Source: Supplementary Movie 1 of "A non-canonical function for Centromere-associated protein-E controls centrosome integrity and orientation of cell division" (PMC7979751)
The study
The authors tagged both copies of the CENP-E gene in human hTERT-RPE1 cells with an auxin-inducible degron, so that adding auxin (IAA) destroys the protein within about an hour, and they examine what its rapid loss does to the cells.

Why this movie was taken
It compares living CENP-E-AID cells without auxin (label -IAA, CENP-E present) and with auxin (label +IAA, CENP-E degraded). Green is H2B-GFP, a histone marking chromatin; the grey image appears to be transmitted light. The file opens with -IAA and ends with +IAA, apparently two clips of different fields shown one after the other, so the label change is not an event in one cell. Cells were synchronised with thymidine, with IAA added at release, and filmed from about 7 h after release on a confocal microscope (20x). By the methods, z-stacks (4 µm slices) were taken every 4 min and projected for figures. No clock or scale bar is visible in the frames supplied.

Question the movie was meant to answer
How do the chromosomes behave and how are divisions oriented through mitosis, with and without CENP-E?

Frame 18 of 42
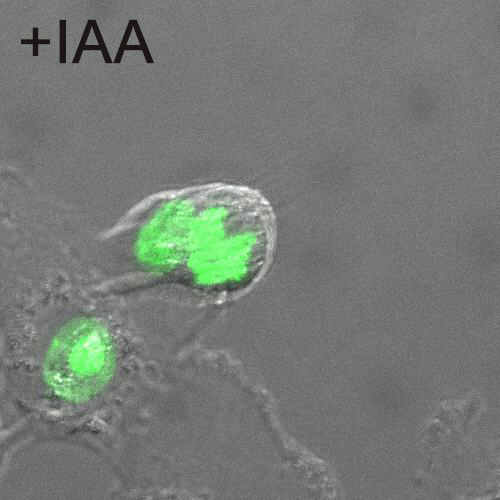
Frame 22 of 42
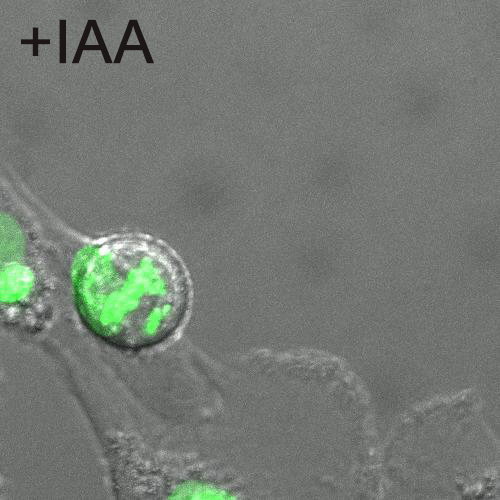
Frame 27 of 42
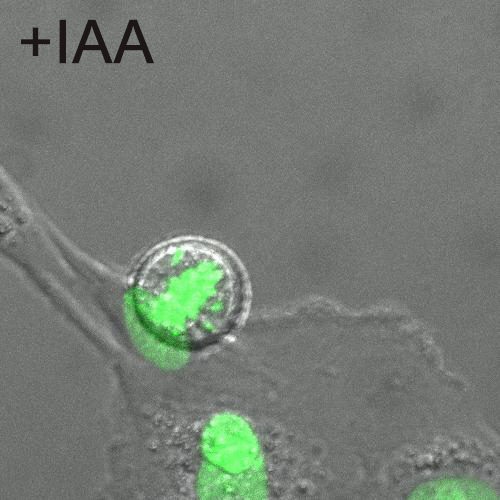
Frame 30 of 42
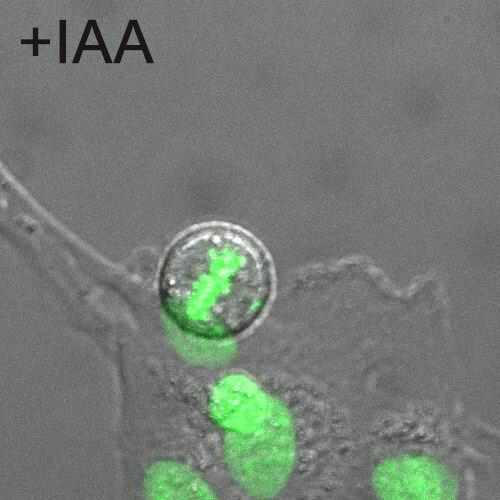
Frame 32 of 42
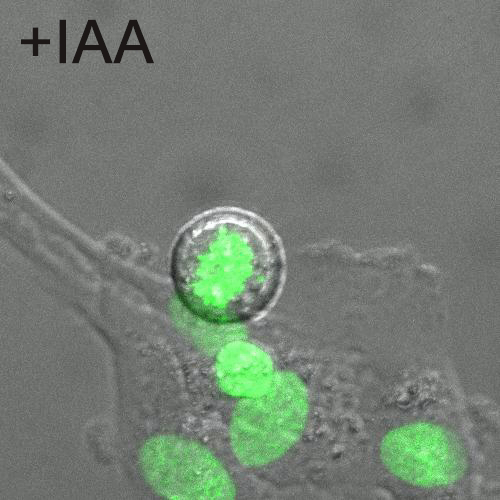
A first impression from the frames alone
The plate opens and re-forms while the off-plate clump stays just as far away, suggesting reversible chromosome scattering rather than tilt alone. Seen: the bar at 22-23 becomes a broad ragged mass at 24-25 and is a bar again by 27, while the main clump stays near the cell margin at roughly constant projected distance from the mass centre. Inference: tilting the spindle to show the plate's face should shorten the projected distance to a clump near a pole, as seems to happen at frame 32, but does not here. Aligned chromosomes may therefore have spread along the spindle and gathered again, so CENP-E may also help keep chromosomes at the equator. The notes favoured tilting for this episode. The clump could instead lie at the spindle's side, where tilt would not foreshorten it.

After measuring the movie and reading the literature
Chromosome plate opens and closes: tilt or spreading?
In one human cell lacking the motor protein CENP-E, the bar of lined-up chromosomes widens into a broad patch and narrows again while stray chromosomes stay near opposite edges of the cell; a slightly lopsided tilt of the spindle explains this as well as true scattering does, and the flat images cannot tell the two apart.

The test that would decide this, fitting the plate's plane in the original z-stacks with marked spindle poles, cannot be run: the file holds a projection only. What follows concerns one cell, with two plate openings.

Seen: in the first dividing cell without CENP-E, a bar of chromosomes becomes a broad patch and then a bar again. Its short axis goes from 33 px at frame 23 to 49-52 px at 24-26 and 37 px at 27, with the long axis at 73-82 px. Strips clear of a nucleus lying underneath agree, and there is no splice. The stray clump stays 35-42 px from the mass centre. A second clump sits at the opposite margin, and the two remain 71-81 px apart over frames 23-28.

Does this exclude tilt? Only its simplest form. Clumps exactly on the spindle axis should draw in to about 0.83 of their starting distance; the lower one went to about 1.2. In the second opening the same prediction roughly holds, 0.86 expected and 0.76 seen. So constant distance occurs in one opening of two. Yet a rigid body with its clumps leaning about 19 degrees in depth fits the clump-to-clump distance over all six frames to 2.6 px, and the clumps lean by a similar amount in the image plane.

Several results cut against my preference for tilt. My first rigid fit left out frame 26, and looked better than it was. Fitting both clumps, off-axis tilt (2.5 px, four parameters) does no better in practice than clumps that simply stay still (3.3 px, two parameters). The first opened mass has fewer holes than the second, so I cannot confirm that both are the same face-on view. I still put tilt first, at about 60%, because it needs only a small rock. Spreading is about 20% and unfinished congression about 15%.

Cohesion fatigue is unlikely: in RPE1 cells under CENP-E inhibition, scattering averaged 362 min after nuclear envelope breakdown, while this plate re-forms within minutes and the cell divides.

The source paper plots this same cell in Fig. 4c and calls the behaviour metaphase-plate rotation, in 50% of cells. It analyses neither clump distances nor spreading, and its 3D reconstructions are of other cells (Fig. 8e). The authors conceded no direct link between astral defects and rotation. That CENP-E helps hold aligned chromosomes was already known. Only a fast, reversible whole-plate spreading would be new; it is not shown, and no control here ties it to CENP-E. Cause and mechanism are untested.

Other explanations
1. Aligned chromosomes really spread along a nearly fixed spindle and regather (reader's view): about 20%. For: clumps held at opposite margins fit about as well as tilt (3.3 px, fewer parameters); on-axis tilt fails; opened mass less hole-marked than in event 2. Against: a modest depth offset removes the conflict; no chromosomes are seen detaching from the bar, and the upper clump's merging could be overlap; 1 of 2 openings only.
2. Late prometaphase, plate not yet fully formed: about 15%, may combine with either. For: frame 23 is about 24 min after nuclear envelope breakdown (Fig. 4c, visual match); several clumps; plate thicker at 27-28 (37-38 px) than 30-31 (26 px). Against: 22-23 is already a bar.
3. Cohesion fatigue: under 3%. For: a referee raised it, and it occurs with CENP-E inhibition in RPE1. Against: published RPE1 scattering averaged 362 min after NEBD; here roughly 30 min, and the bar re-forms and the cell divides.
4. Splice, focus or display artefact: under 3%; same transition in Fig. 4c, outline and neighbours continuous.

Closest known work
PMC7979751 (opened): same cell and same opening, read as plate rotation; clump distances not analysed.
PMC3149067 (opened; Stevens 2011), nearest other: with a CENP-E inhibitor, aligned chromosomes eventually scatter, also in hTERT-RPE1 (35% of cells, mean 362 min after NEBD); scattering with spindle rotation is described. Same: loss of CENP-E function, H2B imaging, scattering plus rotation. Differs: much later, cohesion loss, long mitotic persistence rather than re-formation in minutes.
PMC6336796 (opened): says CENP-E contributes to maintaining already aligned chromosomes, citing earlier work; some aligned chromosomes not maintained after LUBAC loss. Differs: no reversible whole-plate opening in passages read.
PMC12540835 (opened): congression onset of polar chromosomes without CENP-E in RPE-1; not plate opening.
Tame et al. 2016 was not found; known only through the referee and Discussion.
Left as new: only a fast, reversible, whole-plate spreading, which is not shown here.

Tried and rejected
Splice or repeated frame: rejected. Threshold effect: area course the same at 95 and 110, width course cleaner at 110 and in strips clear of the nucleus. Exactly on-axis rigid tilt: disfavoured. 'Constant distance rules out tilt': rejected, since an off-axis rigid tilt fits about as well as still clumps. Cohesion fatigue: timing wrong. Telling tilt from spreading by brightness: uninformative, mean brightness 124-130 in all shapes because of clipping; by holes: mildly against tilt. Repeat in other cells: too few frames. Cell-radius fit hit its search limit and is not used as evidence, except as a loose cap in the simulation. 3D plane and pole tests: cannot be run on this file.

